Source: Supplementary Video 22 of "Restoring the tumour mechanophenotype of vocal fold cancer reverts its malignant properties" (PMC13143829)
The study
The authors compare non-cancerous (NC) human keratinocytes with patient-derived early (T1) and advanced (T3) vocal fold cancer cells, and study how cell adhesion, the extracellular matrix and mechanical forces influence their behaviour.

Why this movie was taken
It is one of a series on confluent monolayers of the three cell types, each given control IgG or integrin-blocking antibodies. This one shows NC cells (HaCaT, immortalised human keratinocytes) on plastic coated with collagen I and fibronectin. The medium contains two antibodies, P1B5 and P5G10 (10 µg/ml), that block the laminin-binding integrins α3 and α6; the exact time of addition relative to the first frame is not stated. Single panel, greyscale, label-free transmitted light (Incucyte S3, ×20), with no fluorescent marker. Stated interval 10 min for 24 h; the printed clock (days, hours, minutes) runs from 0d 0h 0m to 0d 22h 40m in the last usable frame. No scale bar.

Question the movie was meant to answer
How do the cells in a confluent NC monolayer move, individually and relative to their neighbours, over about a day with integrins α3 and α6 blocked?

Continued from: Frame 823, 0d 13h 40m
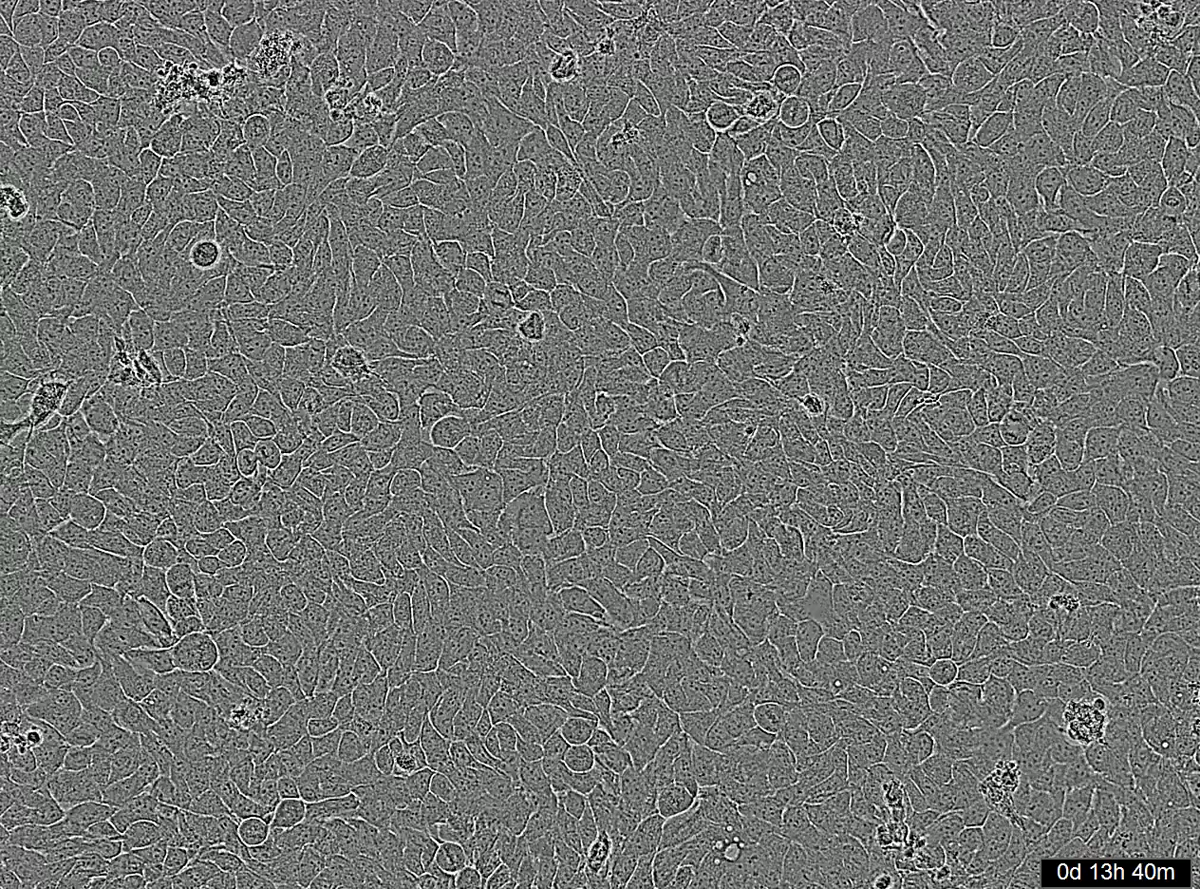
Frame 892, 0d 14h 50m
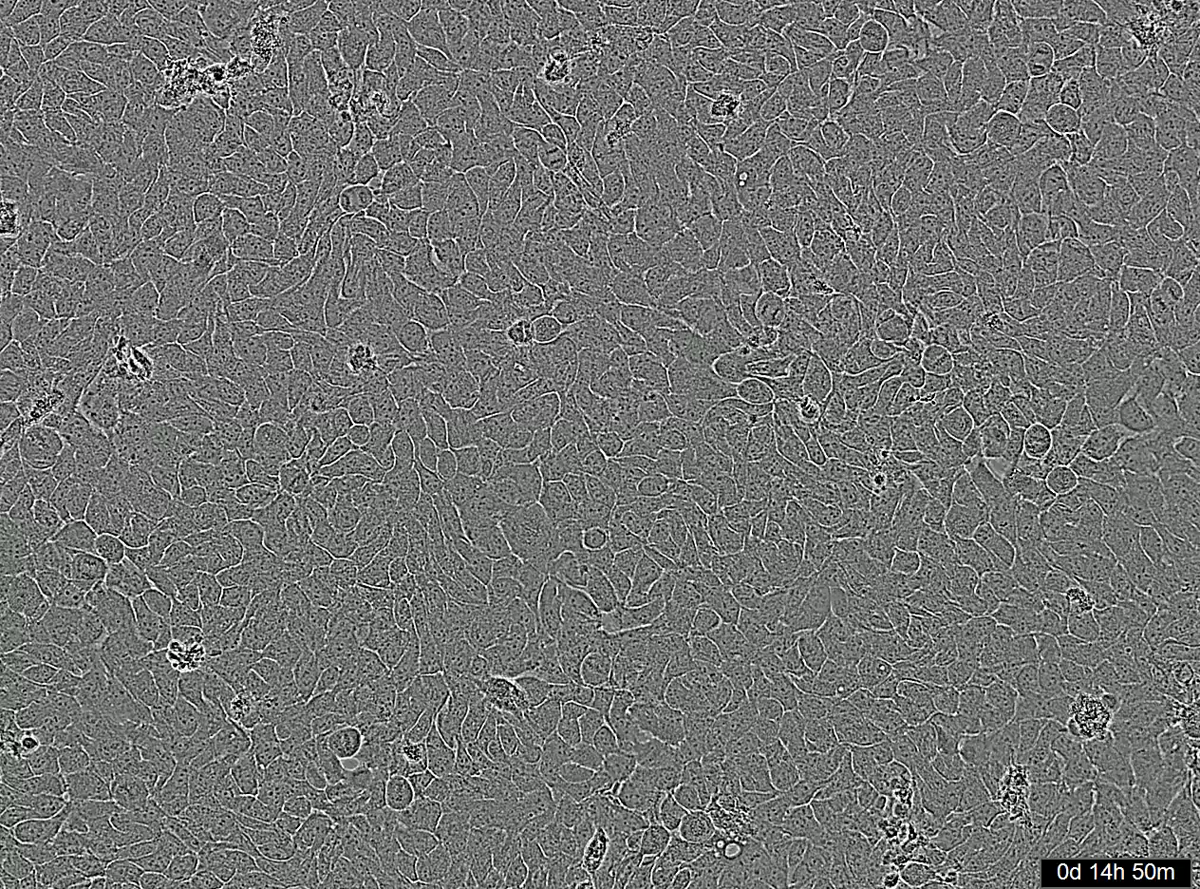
The isolated round cell on the left, held round for about five hours, now appears to finish a much-delayed mitosis. It is still a full-sized sphere at 14h 10m, breaks into two unequal, blebbing lobes at 14h 20m, is two compact bodies at 14h 30m, and these have spread and almost blended into the sheet by 14h 50m. The abrupt split and the absence of granular remains favour prolonged mitotic delay over the death or lost attachment I considered, although fragmentation and detachment could look similar. Just beside it, a keratinocyte rounds at 14h 0m, shows separated chromosome bars at 14h 20m and has flattened by 14h 30m, so the delay belongs to that cell, not to local conditions.

At lower left, a long-rounded cell still smooth at 14h 30m is a granular cluster by 14h 50m, probably an abrupt death. On the right, thin smooth areas flank rounding cells; these may be stretched lamellae or small, brief gaps as cells pull in.

One upper clump shifts left about a cell diameter while most move less, so motion remains local.

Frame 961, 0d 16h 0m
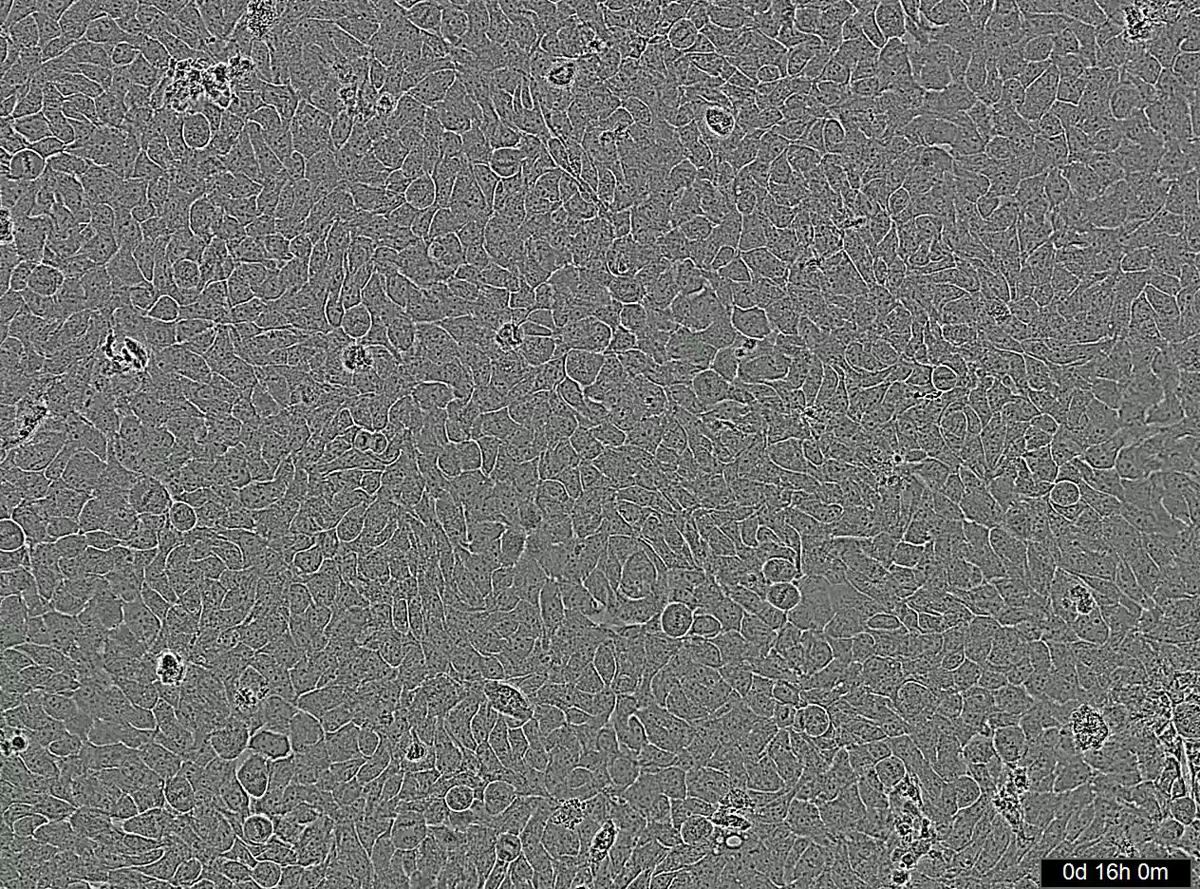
The keratinocytes still pass through mitosis and rejoin the sheet, while dead material gathers mainly at one side. At lower left, a round cell shows a band, probably its metaphase plate, at 15h 0m and has flattened by 15h 30m. Farther up, one that rounds by 15h 10m is a pair at 16h 0m. A third, tethered to its neighbours by strands while round, has flattened by 15h 40m, so its contacts appear to survive rounding and may guide respreading. The smooth notch beside the rounding cells on the right has closed, consistent with a brief retraction rather than lasting loss of cohesion.

At the lower right edge, a broad granular mass spreads in between 15h 20m and 16h 0m, next to the remains of the 6h 0m death; it is probably a cluster of dying cells, some perhaps carried in from outside the view. The lower-left granular cluster tightens into a compact clump without a hole. Right of centre, a rounded granular cell has given way to a small dark spot where borders converge, possibly a rosette of neighbours closing beneath an extruded cell.

That lower-left clump drifts down and left by under a cell diameter, whereas most clumps and the cells around them shift by a quarter of a cell diameter or less, so local rearrangement continues without streaming.

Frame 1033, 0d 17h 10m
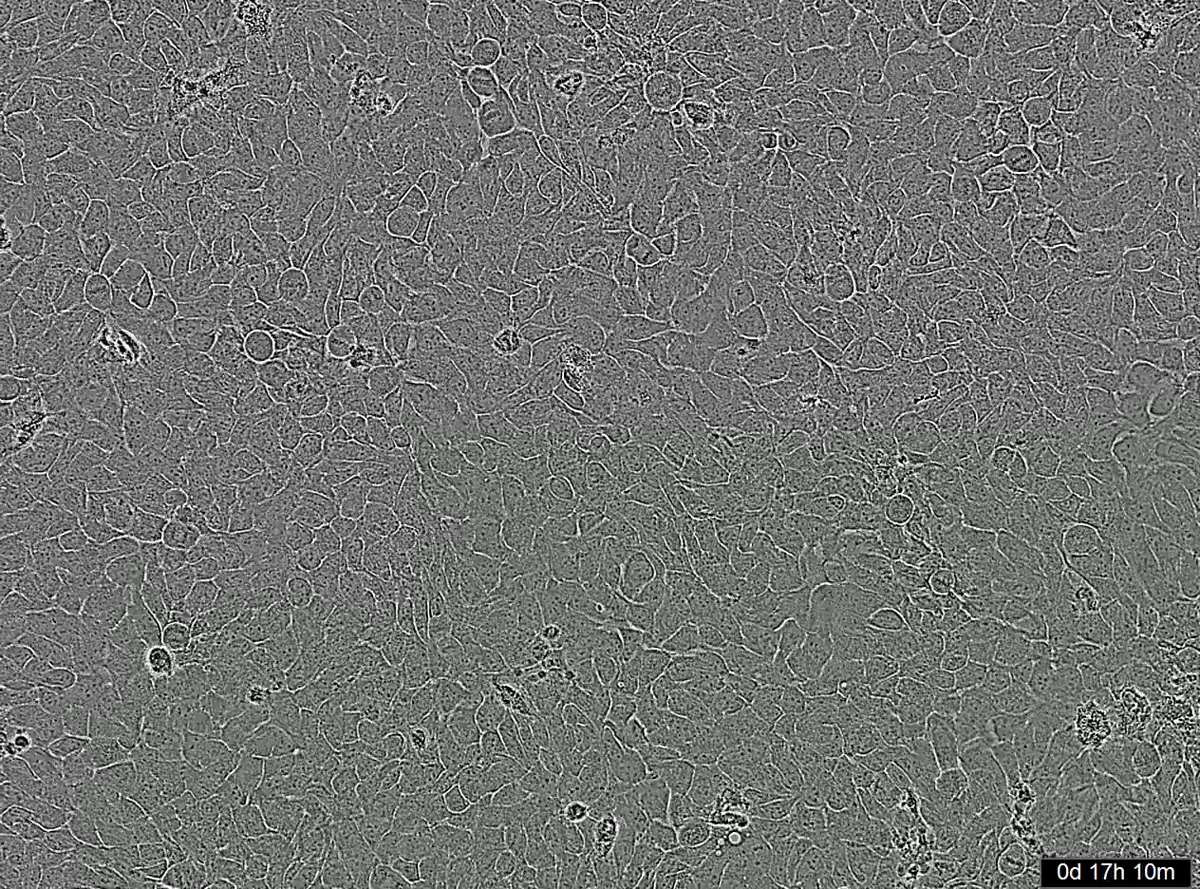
The keratinocytes divide quickly and rejoin a closed sheet, while new deaths keep appearing beside them. In the lower-right region, one banded cell, probably in metaphase, divides and blends in by 16h 30m; another, banded at 16h 10m, is a dark pair at 16h 30m and has flattened by 16h 40m. A third completes the sequence nearby, so mitotic exit and respreading remain efficient here. Rounded cells also gather at the upper centre and upper right by 17h 0m.

Dead material increases most at the lower right, where a second rounded granular cluster stands beside the remains of the 6h 0m death by 16h 50m and joins them to the mass at the edge. Granular clusters also appear below centre by 17h 0m and near the middle by 17h 10m, probably abrupt deaths, with no hole. Near the bottom, earlier granular remains have tightened into a compact dark body by 16h 40m. The dark spot I read as a possible closing rosette is now flanked by more granular material, so clean extrusion looks less certain.

Two upper-central clumps approach each other, each by under half a cell diameter. If they ride on cells, the sheet is converging locally there, rather than streaming.

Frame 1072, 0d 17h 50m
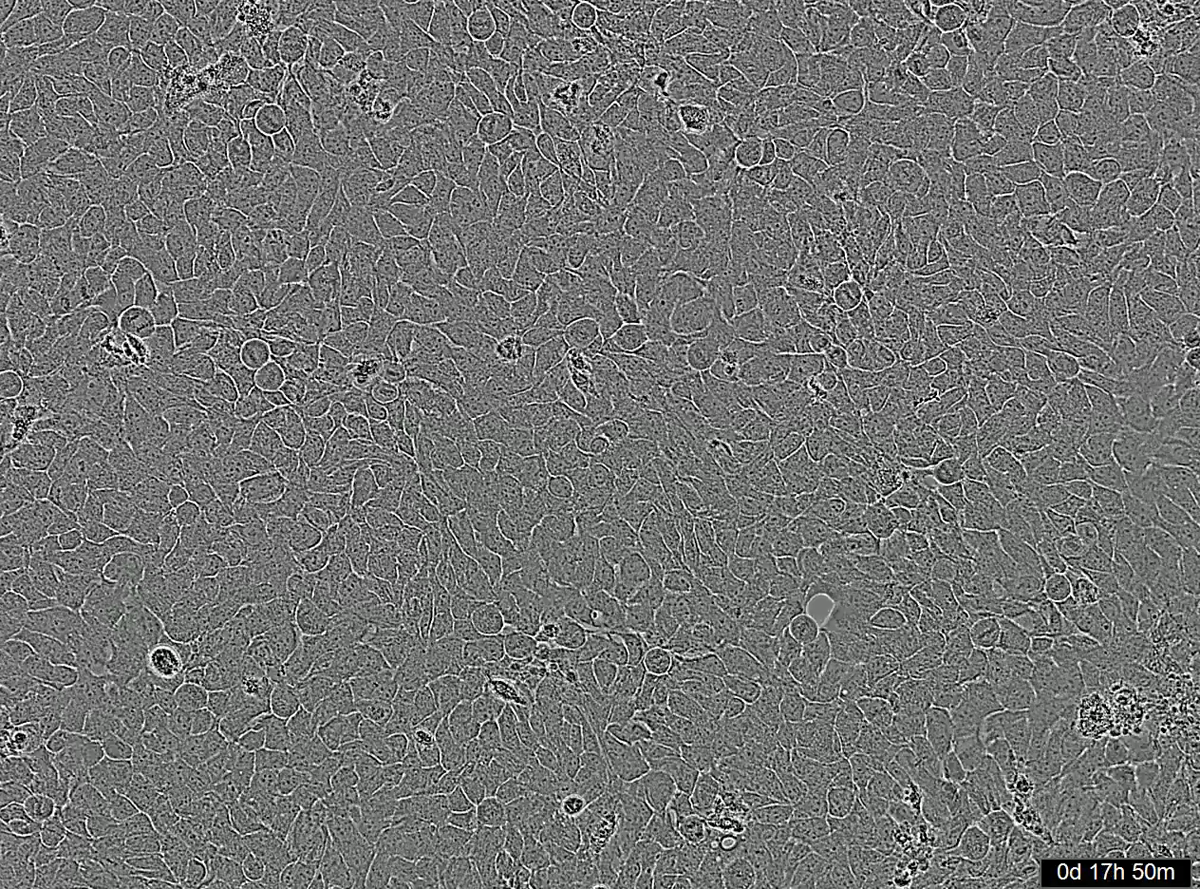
A keratinocyte rounding up appears to pull a small hole into the sheet, the most convincing loss of closure so far. In the lower-right region, a broad, flat cell draws in its thin margin by 17h 20m and is round by 17h 30m. By 17h 50m a sharply bounded, featureless patch sits beside it, probably bare substrate, though a fluid-filled bleb is possible. Mitotic cells generally dismantle matrix adhesions and contract their cortex, so neighbours must spread to cover the vacated area. Here they may lag, but the role of the integrin block is unresolved.

Other divisions leave no hole: nearby, one round cell becomes two small dark bodies by 17h 40m and blends in by 17h 50m, while the upper-right cluster flattens by 17h 30m. A cell on the left becomes a pair by 17h 30m that stays rounded at 17h 50m, so respreading speed varies.

At lower left, a dark granular body swells into a smooth-rimmed sphere, possibly a dying cell losing volume control.

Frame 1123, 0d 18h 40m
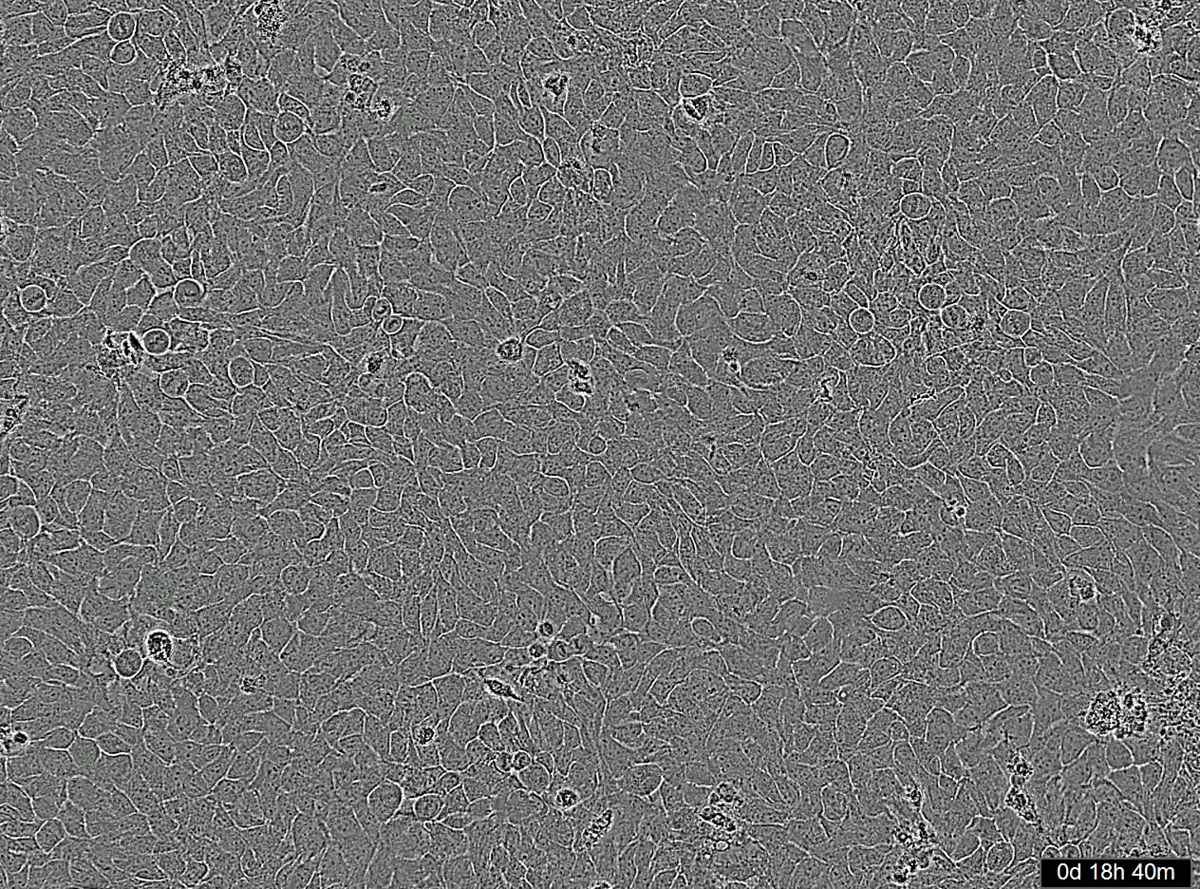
The small hole beside the rounded keratinocyte in the lower-right region closes as that cell finishes dividing, so the opening was temporary. It persists at 18h 0m, is still sharply bounded at 18h 10m as the cell becomes a compact dark pair, and has gone by 18h 20m. Lamellae from the daughters, the neighbours or both have probably crept across, using collagen and fibronectin receptors, though the spread itself is not resolved because imaging contrast is always low at that spot. Closure within about half an hour favours a gap over a bleb, though a collapsing bleb is not excluded.

The pair on the left that I called slow to respread has flattened by 18h 0m, so it was barely delayed. New rounded cells gather at the upper right by 18h 40m. The swollen sphere at lower left loses its smooth halo and darkens, consistent with a dying cell collapsing.

A dark body right of centre moves down and right by more than a cell diameter, mostly between 18h 10m and 18h 30m, after a rounded cell beside it disappears. The cells around it stay within a quarter of a cell diameter, so it was probably pushed by local respreading, or is loosely attached.

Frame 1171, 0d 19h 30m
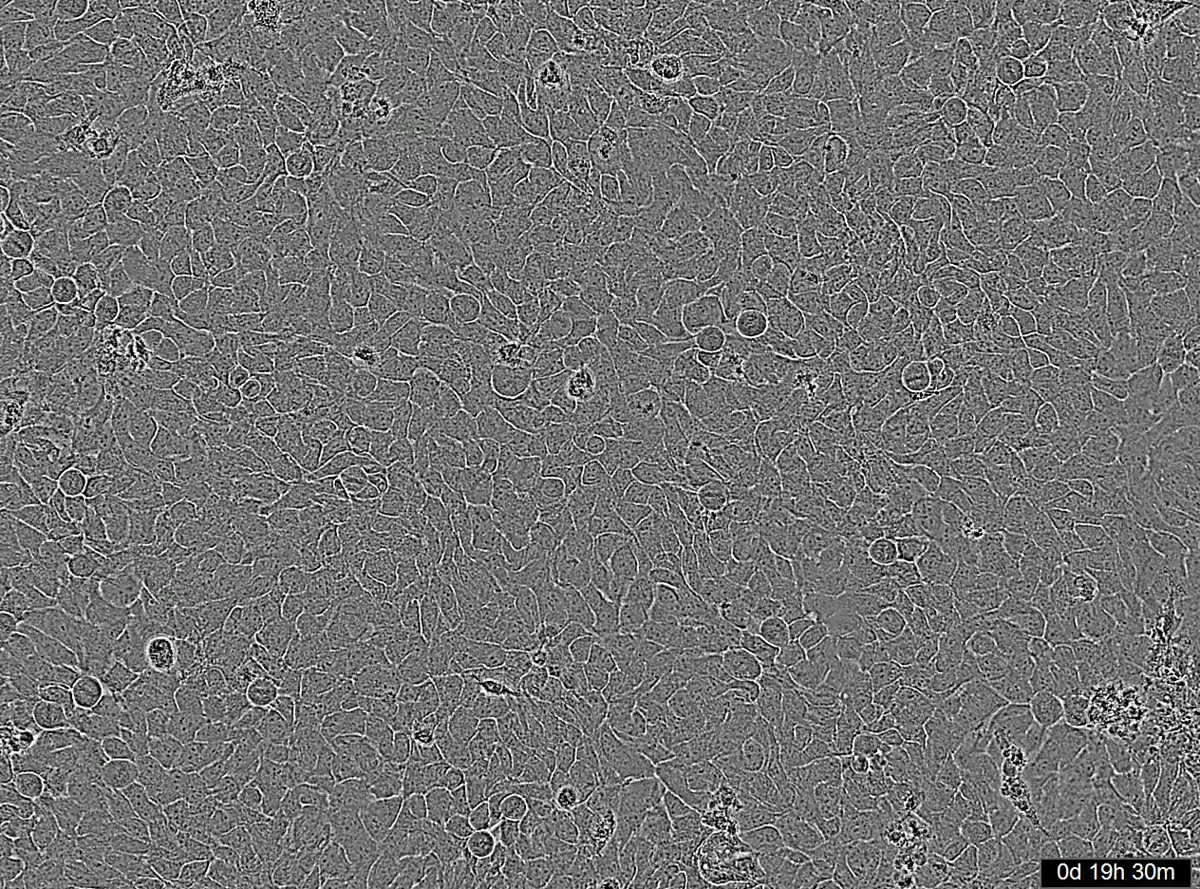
The keratinocytes still round, divide and flatten in bursts without opening the sheet. On the left, one cell is round by 18h 50m and a compact pair by 19h 30m. Its neighbour against the granular remains shows a band, probably the metaphase plate, at 19h 0m and has blended in by 19h 20m. The upper-right group has mostly flattened, while a chain of rounded cells gathers on the left by 19h 30m. The daughters' remaining grip, probably on collagen and fibronectin, still supports rapid respreading.

Deaths continue alongside. At upper left, granular remains appear by 18h 50m to 19h 0m, with no hole. Near the bottom edge, a large granular body with a distinct rim appears by 19h 0m, probably another dying cell.

An upper-central clump moves up and left by more than a cell diameter while nearby clumps barely shift. Rounded cells crowd it around 19h 0m and then disappear, so local division and respreading, rather than streaming, probably displaced it.

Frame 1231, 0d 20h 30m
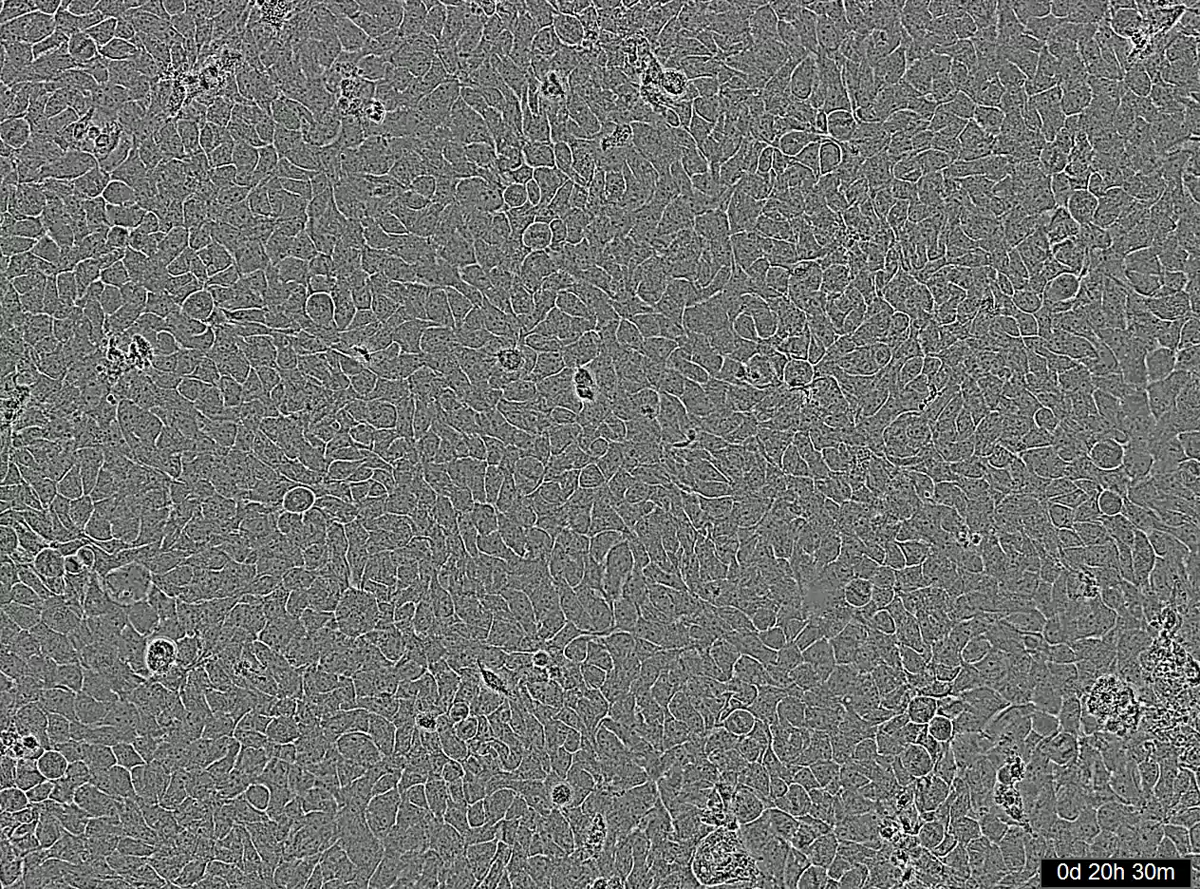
The keratinocytes complete another burst of mitosis in a closed sheet whose net movement stays small. The chain of rounded cells on the left has mostly flattened by 20h 20m to 20h 30m, and the rounded cells near the centre give way to small dark bodies by 20h 0m, then blend in, consistent with daughters respreading. Beside the large granular mass at lower right, cells are round by 19h 50m and mostly flattened by 20h 30m, so dead material next to them does not prevent recovery. Just left of these, a cell rounding by 20h 20m is a probable dividing pair at 20h 30m. None of these divisions leaves a bare, sharp-rimmed patch, so the remaining grip is enough to keep the layer whole.

At the upper centre, a compact, rimmed body becomes an irregular granular cluster by 20h 20m, probably a dying cell fragmenting. The cells shift by less than a quarter of a cell diameter in this hour and most clumps move little more, so turnover rearranges neighbours locally without streaming.

